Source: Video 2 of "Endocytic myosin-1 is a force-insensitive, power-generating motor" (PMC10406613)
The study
The authors purify the motor and lever domains of budding yeast (Saccharomyces cerevisiae) Myo5, with its calmodulin light chain, and measure its kinetics and mechanics in vitro, with and without phosphorylation at one regulatory site (the TEDS site, S357).

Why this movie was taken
It is the unphosphorylated half of a pair of in vitro motility assays; this Myo5 was treated with lambda phosphatase. No cells are present. Motors are held on an antibody-coated coverslip, and rabbit muscle actin filaments labelled with rhodamine-phalloidin (white) are added with 1 mM ATP, at about 20°C. Seven panels are labelled with the Myo5 concentration incubated in the chamber, which sets surface density: 100, 150, 200, 250 nM (top), 300, 400, 500 nM (bottom); the eighth position is empty. The 100 and 150 nM movies are shorter, so those panels are black by the end. The other panels were taken at one frame every 4 s and play at 16 frames per second. Scale bar 5 µm.

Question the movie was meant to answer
How do actin filaments behave on surfaces carrying different amounts of unphosphorylated Myo5?

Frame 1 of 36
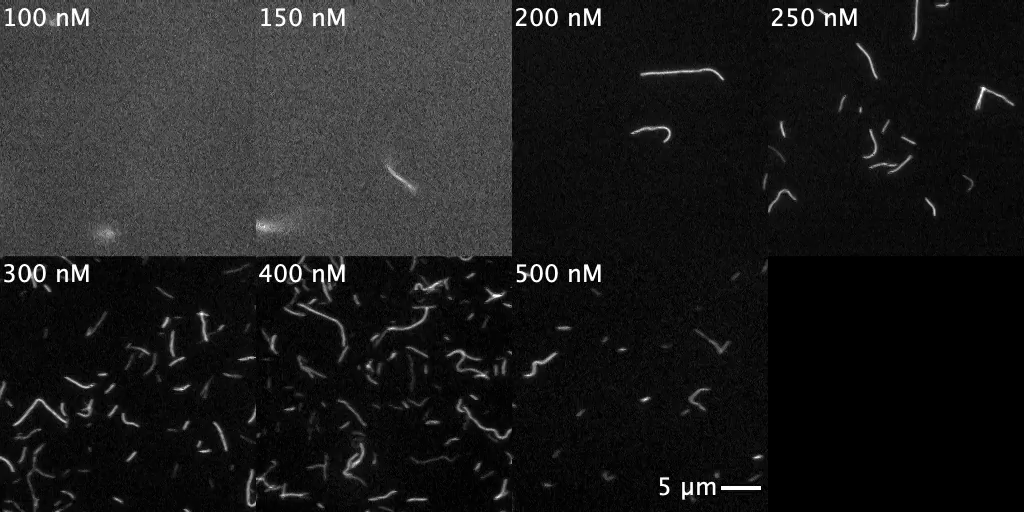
Myo5 is a type I myosin that, in yeast, works with Arp2/3-driven actin assembly at endocytic sites. Here only its motor and lever, with calmodulin bound, are tethered to glass. Each head hydrolyses ATP, binds actin, swings its lever and lets go. Because the heads are fixed and walk toward barbed ends, a captured filament should glide with its pointed end leading. Each head spends only part of its cycle strongly bound, so holding and moving a filament takes several heads within reach. From other work on type I myosins, a TEDS site without phosphate slows entry into the strongly bound, force-producing state, so this Myo5 should need a high density. The panels test that.

At this instant, capture depends on density. At 100 nM actin is only a defocused smear, probably a filament drifting above the surface. At 150 nM one filament is near focus but blurred at its ends, as if loosely held. Two long filaments lie sharp at 200 nM, and many more at 250 to 400 nM, some sharply bent, perhaps by motors pushing against a held point. At 500 nM filaments are sparser and mostly short, so capture is not simply proportional to Myo5; fragmentation or uneven actin loading could explain this. A single frame cannot show gliding.

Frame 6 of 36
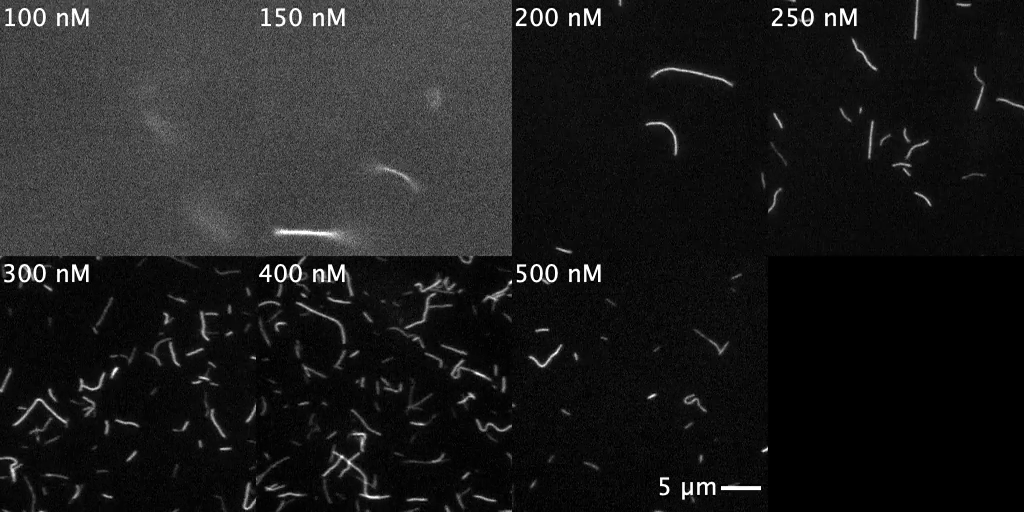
Above a density threshold, unphosphorylated Myo5 now does work on actin: at 200 nM both long filaments advance roughly 1 to 2 µm along their own lengths in 20 s, so somewhere near 0.1 µm/s or less. They flex and straighten as they go, which suggests few heads hold them at any moment. Below that, bound heads do not give productive transport. At 150 nM one filament swings about a held end and another goes in and out of focus near the same place without net gliding; at 100 nM nothing stays captured.

More motor does not make motion uniform. At 300 nM a large bent filament, and at 500 nM a V-shaped one, barely move, probably pinned by inactive heads, while another 500 nM filament curls into a loop, as if pushed against a stuck tip. The cluster appearing abruptly at 400 nM is probably actin landing from solution. The sharp bend at 250 nM separated into two filaments, so it was either overlap or a filament that broke, not simply a buckle.

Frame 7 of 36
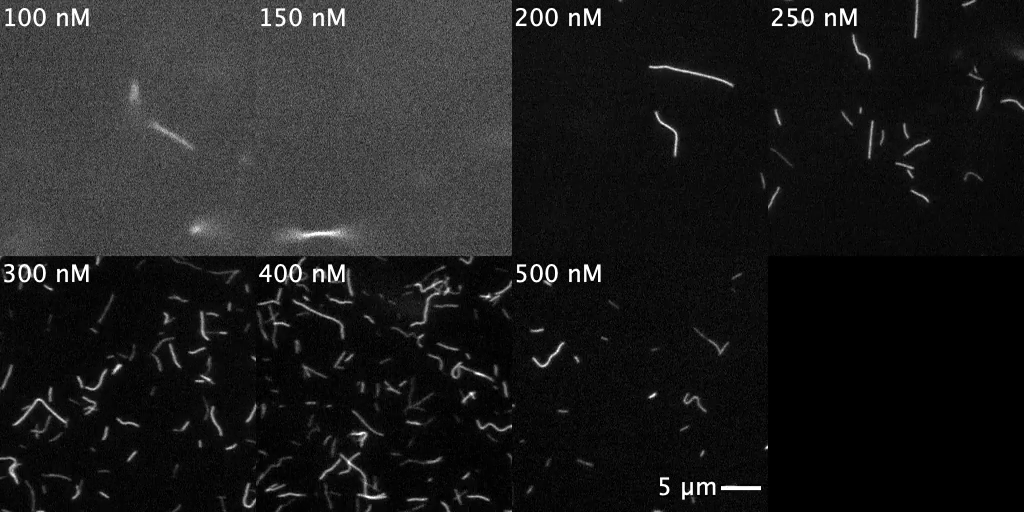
At 100 and 150 nM, Myo5 touches actin but does not commit it to transport. At 150 nM the lower filament keeps its place and length, but its middle is sharp while both ends blur, as if one or a few heads tether it near the centre and the ends swing in solution. The other filament there has left focus, consistent with release. At 100 nM a segment comes into focus for the first time, so actin reaches the surface, though one frame cannot show that it is bound.

At 200 nM both filaments change shape far more than they advance. The lower one keeps one end nearly in place while the other swings by over 1 µm, and the upper one straightens at one end. This is probably thermal motion of stretches with no motor attached, so gliding speed should not be read from it. At 500 nM the loop has opened into a wave, so any block there was temporary, or it was slack rather than compression. The V-shaped filament there and the large bend at 300 nM stay put.

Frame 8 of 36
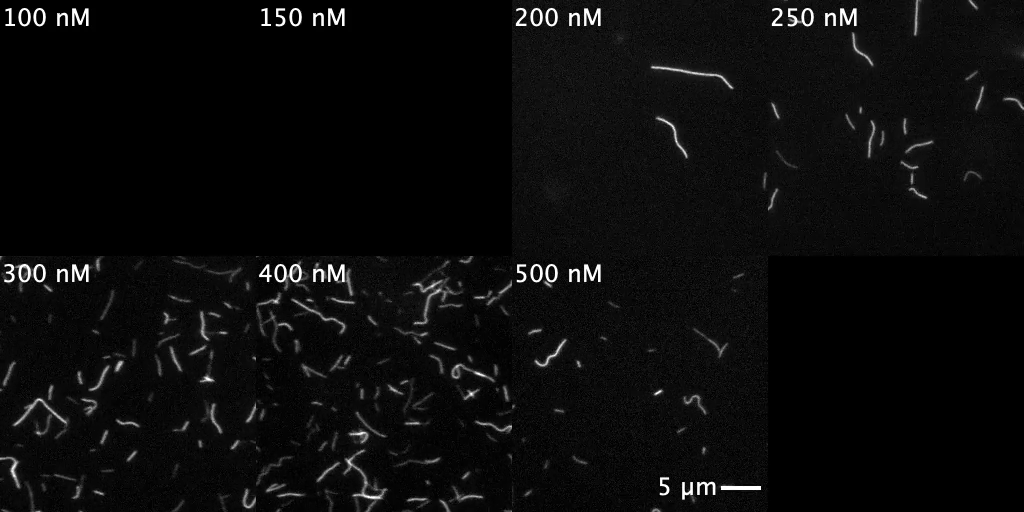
The 100 and 150 nM recordings have ended, so their blank panels do not mean that Myo5 released actin. Within those short records, neither density gave sustained transport.

At 200 nM, Myo5 makes little net progress in this interval. The upper filament's rear moves forward only about 0.25 µm, which returns it to where it lay 8 s into a slow stretch, while its front stays at the same distance along the axis and dips into a kink. Heads pushing from behind a held tip could do this, but thermal bending of a loosely held stretch is as likely. On the lower filament the loose end has changed: its leading end, almost fixed a moment ago, now swings by over 1 µm. Heads have therefore let go near the front, as expected when few are attached and each binds only briefly.

At 400 nM a long filament becomes wavier and its far end draws back while the other end stays put, so attachment also looks uneven at high density. At 500 nM a short filament shifts about 0.8 µm along its axis. The V-shaped one keeps its long arm still, but its short arm begins to slip past the fork, by about 0.4 µm. Driven and held actin therefore lie side by side there, the holds probably being inactive heads.

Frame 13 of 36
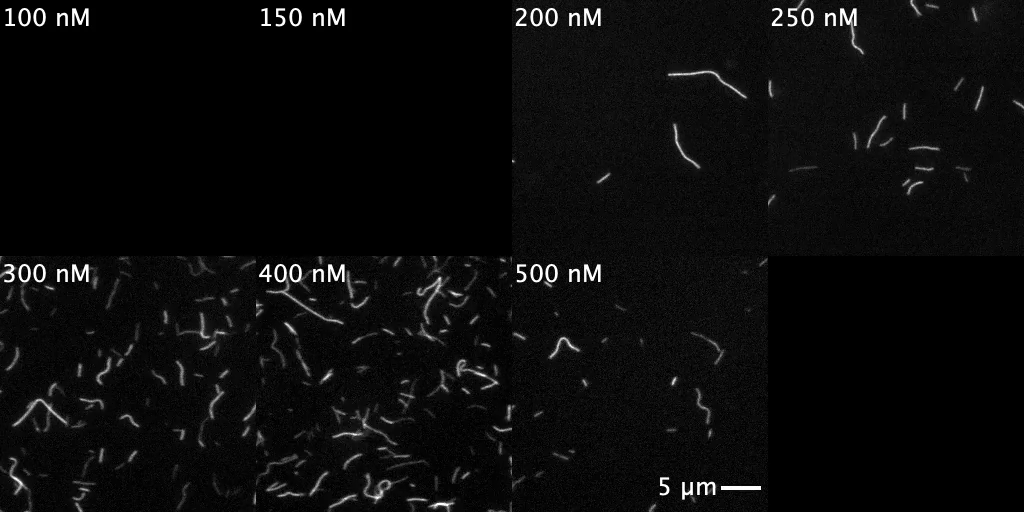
Unphosphorylated Myo5 is now transporting actin persistently at 200 nM and at 500 nM, at similar speeds. Over 20 s both ends of the two long filaments at 200 nM advance about 2 µm, near 0.1 µm/s, while unheld stretches still swing. The hold I suggested on the upper filament's front was therefore temporary, if it existed. At 500 nM a short filament glides about 2.5 µm, and the wavy one advances about 2 µm, its front turning back into an arch. Similar speeds would fit travel limited by the heads' own cycle once enough are engaged, but these are few filaments.

Capture also continues: a blurred segment at 200 nM becomes sharp 4 s later, consistent with actin landing from solution. At 400 nM one end of the long filament advances about 2 µm as its hooked far end straightens, probably motors pulling out slack. The large bend at 300 nM remains pinned. At 500 nM the short arm of the V slides about 1 µm past the fork while the end of the long arm at the fork stays put, so the V is more likely two crossing filaments, one driven and one held, than one bent filament.

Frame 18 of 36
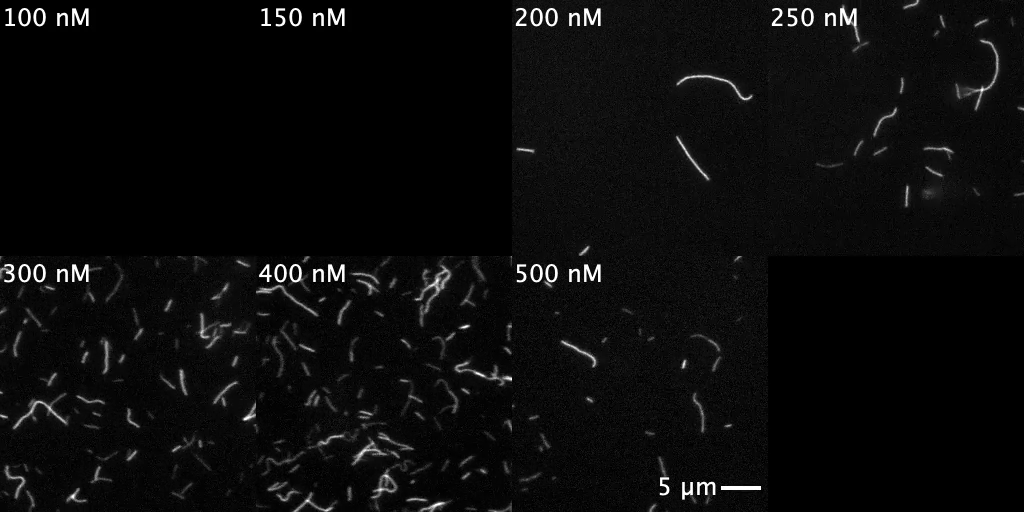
Unphosphorylated Myo5 keeps transporting actin, but its attachments also load and release filaments. At 200 nM the upper filament's front stays put for about 12 s while its rear advances roughly 1 µm and a hump rises between them. The hump then flattens as the front moves on, and the tip bends. This makes the temporary hold I doubted more likely, though thermal bending may contribute. The lower filament advances 1.5 to 2 µm, again near 0.1 µm/s. A short segment pivots sharply in place before leaving, as expected when too few heads hold it.

At 500 nM the arched filament runs 2 to 3 µm, its rear drawn over the arch until it is nearly straight, then slows as its tip hooks. The short arm of the V has parted from the long one and keeps moving, which confirms that two filaments crossed there. At 400 nM another filament's hook opens as its body advances, probably because motors pull out slack. The large bend at 300 nM still holds one end, but its other end has begun to creep outward, by about 0.5 µm.

At 250 nM Myo5 captures a long filament from one end. A short sharp stretch with a blurred tail appears first; 4 s later most of the length is sharp and only the far end blurs. Heads probably grip one end and the rest is drawn down as it comes within reach of more of them.

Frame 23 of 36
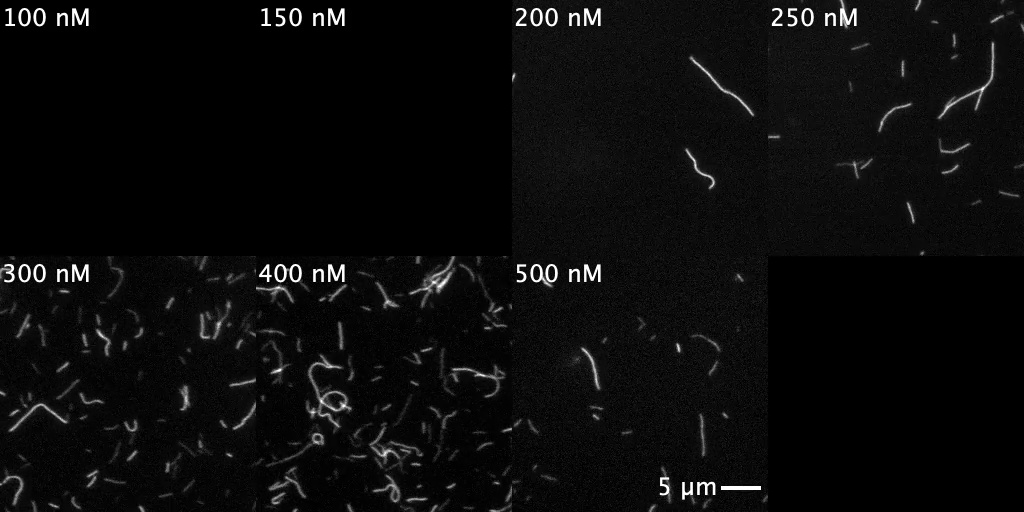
Unphosphorylated Myo5 lets the leading tip set where actin goes. At 500 nM the filament whose tip had hooked did not stall: its body follows the hook and it glides about 3 µm in 20 s. A neighbour also advances about 3 µm, so both run near 0.15 µm/s. That is somewhat faster than the roughly 0.1 µm/s still seen at 200 nM, so my "similar speeds" may hide a modest density effect, though few filaments are involved.

Transport and holding still compete. At 200 nM the lower filament's rear advances about 2 µm, but its front gains less and bends into an S, probably as heads push against a brief hold; the upper filament's loose rear whips straight. At 400 nM a wavy filament winds into a tight loop about 1.4 µm across, as expected when motors drive actin against a pinned tip. The larger ring nearby appears within 4 s after local blur, too fast for gliding, so it probably landed from solution. At 250 nM, the blurred stretch became sharp within 4 s, supporting fresh capture.

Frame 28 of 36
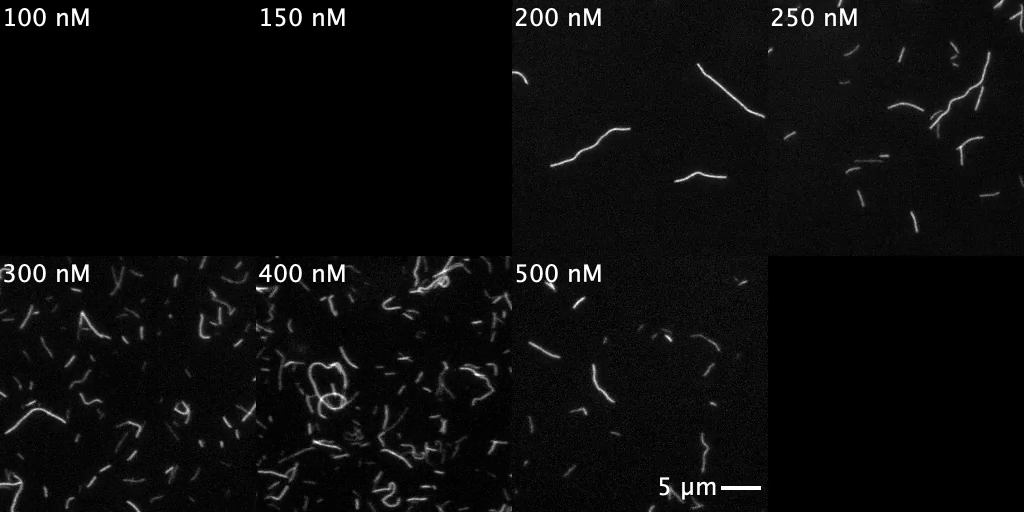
Unphosphorylated Myo5 starts moving actin almost as soon as it captures it. At 200 nM a long filament lands with one end sharp and the other blurred, is sharp throughout 4 s later, and then glides roughly 0.5 to 1 µm in 8 s. Heads probably grip one stretch first, and the rest is drawn down as more bind. At 500 nM another filament settles where there had been blur and then glides about 2 µm in 16 s, close to the 0.13 µm/s of its curved neighbour. Once enough heads are within reach, transport therefore needs no long run-in.

Holding still interrupts it. At 200 nM the lower filament's S springs open within 4 s, but its front then stays put for about 16 s while its rear swings, so straightening there is not transport. The tight loop at 400 nM has opened, so any pin was temporary. At 250 nM the fork separates as the long filament slides, which fits overlapping filaments, not a branch.

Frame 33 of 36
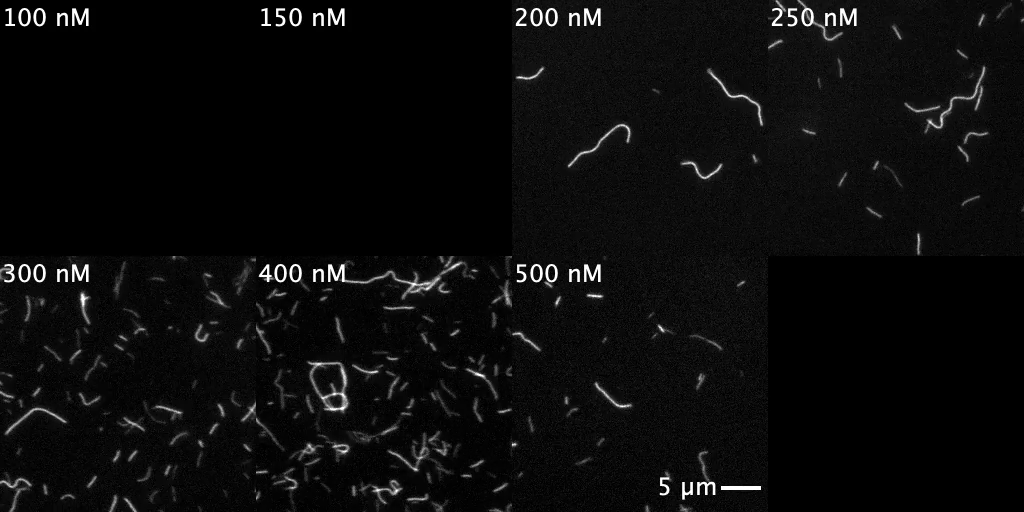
Transport and local holding continue together on unphosphorylated Myo5. At 500 nM two filaments glide 2 to 2.5 µm in opposite directions in 20 s, so motors on their polar tracks, not flow or drift, drive them. At 200 nM the filament captured about 32 s ago is still being transported: its rear advances about 2.3 µm, and another filament slides about 2 µm into the field. All run near 0.11 to 0.12 µm/s, which weakens the density effect on speed I suggested earlier.

Fronts advance less freely. The recently captured filament moves its front on by only about 0.6 µm before the tip flips into a hook and stays there for 8 s, and at 250 nM the long filament's rear advances nearly 2 µm as its front folds up, probably driven against a hold. The older lower filament at 200 nM, which glided well in the first minute and a half, has stalled: its front stays put for most of this interval, then swings free as the filament bends into an S without net advance. Gliding can therefore stop on a filament that Myo5 had been moving, probably when it runs onto a head that does not let go.

At 400 nM the ring's wavy side pulls straight without the ring leaving, probably motors removing slack between held points. A long filament there appears within 4 s, consistent with landing. The 300 nM bend keeps both ends in place in this interval.

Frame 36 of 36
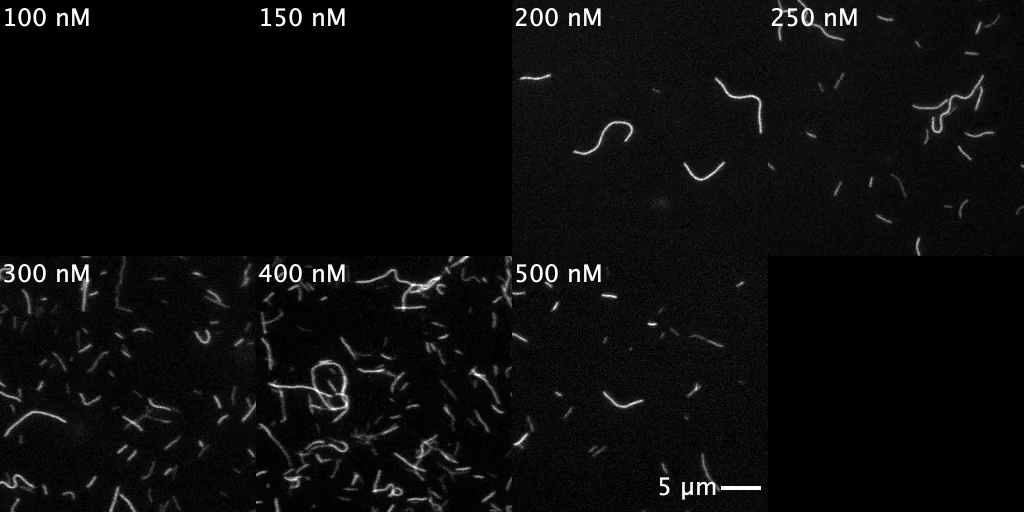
By the end, unphosphorylated Myo5 drives continuous gliding wherever density is sufficient, but attachment remains patchy. At 500 nM the curved filament advances about 1.5 µm in 12 s, a short one about 1.8 µm, and another leaves the field in the opposite direction at about 2 µm, roughly 0.12 to 0.17 µm/s. At 200 nM the upper right filament gains 1 to 1.5 µm, its body feeding around a near right-angle bend behind the tip. That comparison leaves only a small possible density effect on speed.

Holds near the front still bend actin. At 250 nM the long filament's rear advances about 1 µm while its front folds into a hairpin. At 200 nM the recently captured filament keeps its hooked tip in place while its rear closes in, so its two ends come from about 8 to 6 µm apart. Both strengthen the case for local holds at the leading end. The older stalled filament at 200 nM flips from S to V within 4 s without net travel; its middle stays put while an end swings, so a few heads probably hold it near the middle.

At 400 nM an arm about 7 µm long appears beside the ring in one interval, too fast for gliding, so it landed or swung down. The ring's straight side then rounds up, suggesting a held point released. The 300 nM bend keeps both ends in place.

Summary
Each Myo5 head binds actin, swings its lever and releases after ATP binds, so moving a filament takes several heads within reach. Within their short recordings, heads at 100 and 150 nM only touched or tethered actin, and one filament swung or blurred about a held point. By 20 s, filaments at 200 nM were advancing along their own lengths. By 48 s, transport was persistent at 200 and 500 nM, and it continued to 140 s, mostly near 0.1 to 0.15 µm/s. From about 48 s, some fronts stalled while rears advanced, bending the actin; some of these holds later gave way. One 200 nM filament that had glided for about 90 s then stalled to the end. New filaments kept landing, gripped first at one end; one captured at 200 nM at 96 s glided at once, and its rear was still being moved at 128 s after its tip had hooked and stopped. Two filaments gliding in opposite directions at 500 nM (108 to 128 s) argue against flow. Some actin stayed held: one short filament at 250 nM never moved, and the large 300 nM bend kept one end fixed while the other moved about 1.5 µm by 108 s and the bend opened.

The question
Unphosphorylated Myo5 moves actin, but only above a threshold between 150 and 200 nM. Below it, actin contacts the surface without sustained gliding (frames 1 to 7). At 200 nM, long filaments glide, though loose stretches swing (frames 6 to 36) and short ones pivot or leave (frames 13 to 18). At 250 to 500 nM, gliding coexists with stationary or deformed filaments (frames 13 to 36), and higher density brings little visible gain in speed. The movie answers clearly that motility depends on density, but only partly how speed does: the low-density records are short, actin loading differs between panels, few filaments could be followed, and crowding hides many at 300 and 400 nM. In the paired movie, phosphorylated Myo5 already glides actin at 40 nM but not at 30 nM, at roughly 0.6 µm/s with little change up to 200 nM. Phosphorylation thus goes with a threshold about five times lower and gliding about five times faster.

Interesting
1. Fronts stall while rears advance (200 nM, frames 13 to 18 and 31 to 36; 250 nM, frames 29 to 36), and one 250 nM filament stays within 0.1 µm throughout. Inactive heads that ignore ATP may resist active ones; in muscle myosin assays, removing or blocking such heads raises the moving fraction (PMC6494787). I am fairly sure of the deformation but unsure of its cause. Blocking inactive heads with unlabelled actin before the assay, or varying ATP, would test this.

2. Speeds at 200 and 500 nM are similar, yet phosphorylated Myo5 is much faster. If the TEDS phosphate mainly speeds strong attachment, slow attachment may limit gliding here, rather than detachment alone; drag from held heads could also slow it. In other motility assays, speed at saturating density depends on both steps (PMC8560993). Confidence is low to moderate. Tracking many filaments of known length across densities, with ADP or ATP varied, would test it.

3. Actin at 500 nM is much sparser than at 400 nM and lacks its long filaments. The V-shaped actin there does not show breakage: a short filament glided off the end of a held one. In the paired movie, actin is also shortest at the two highest densities, and one long filament appears to come apart as it glides, though overlap is hard to exclude. Motors pulling against holds could therefore break actin; uneven loading could also explain this. Confidence is low. Following two-colour filaments from one measured actin stock, faster than every 4 s, would distinguish these.

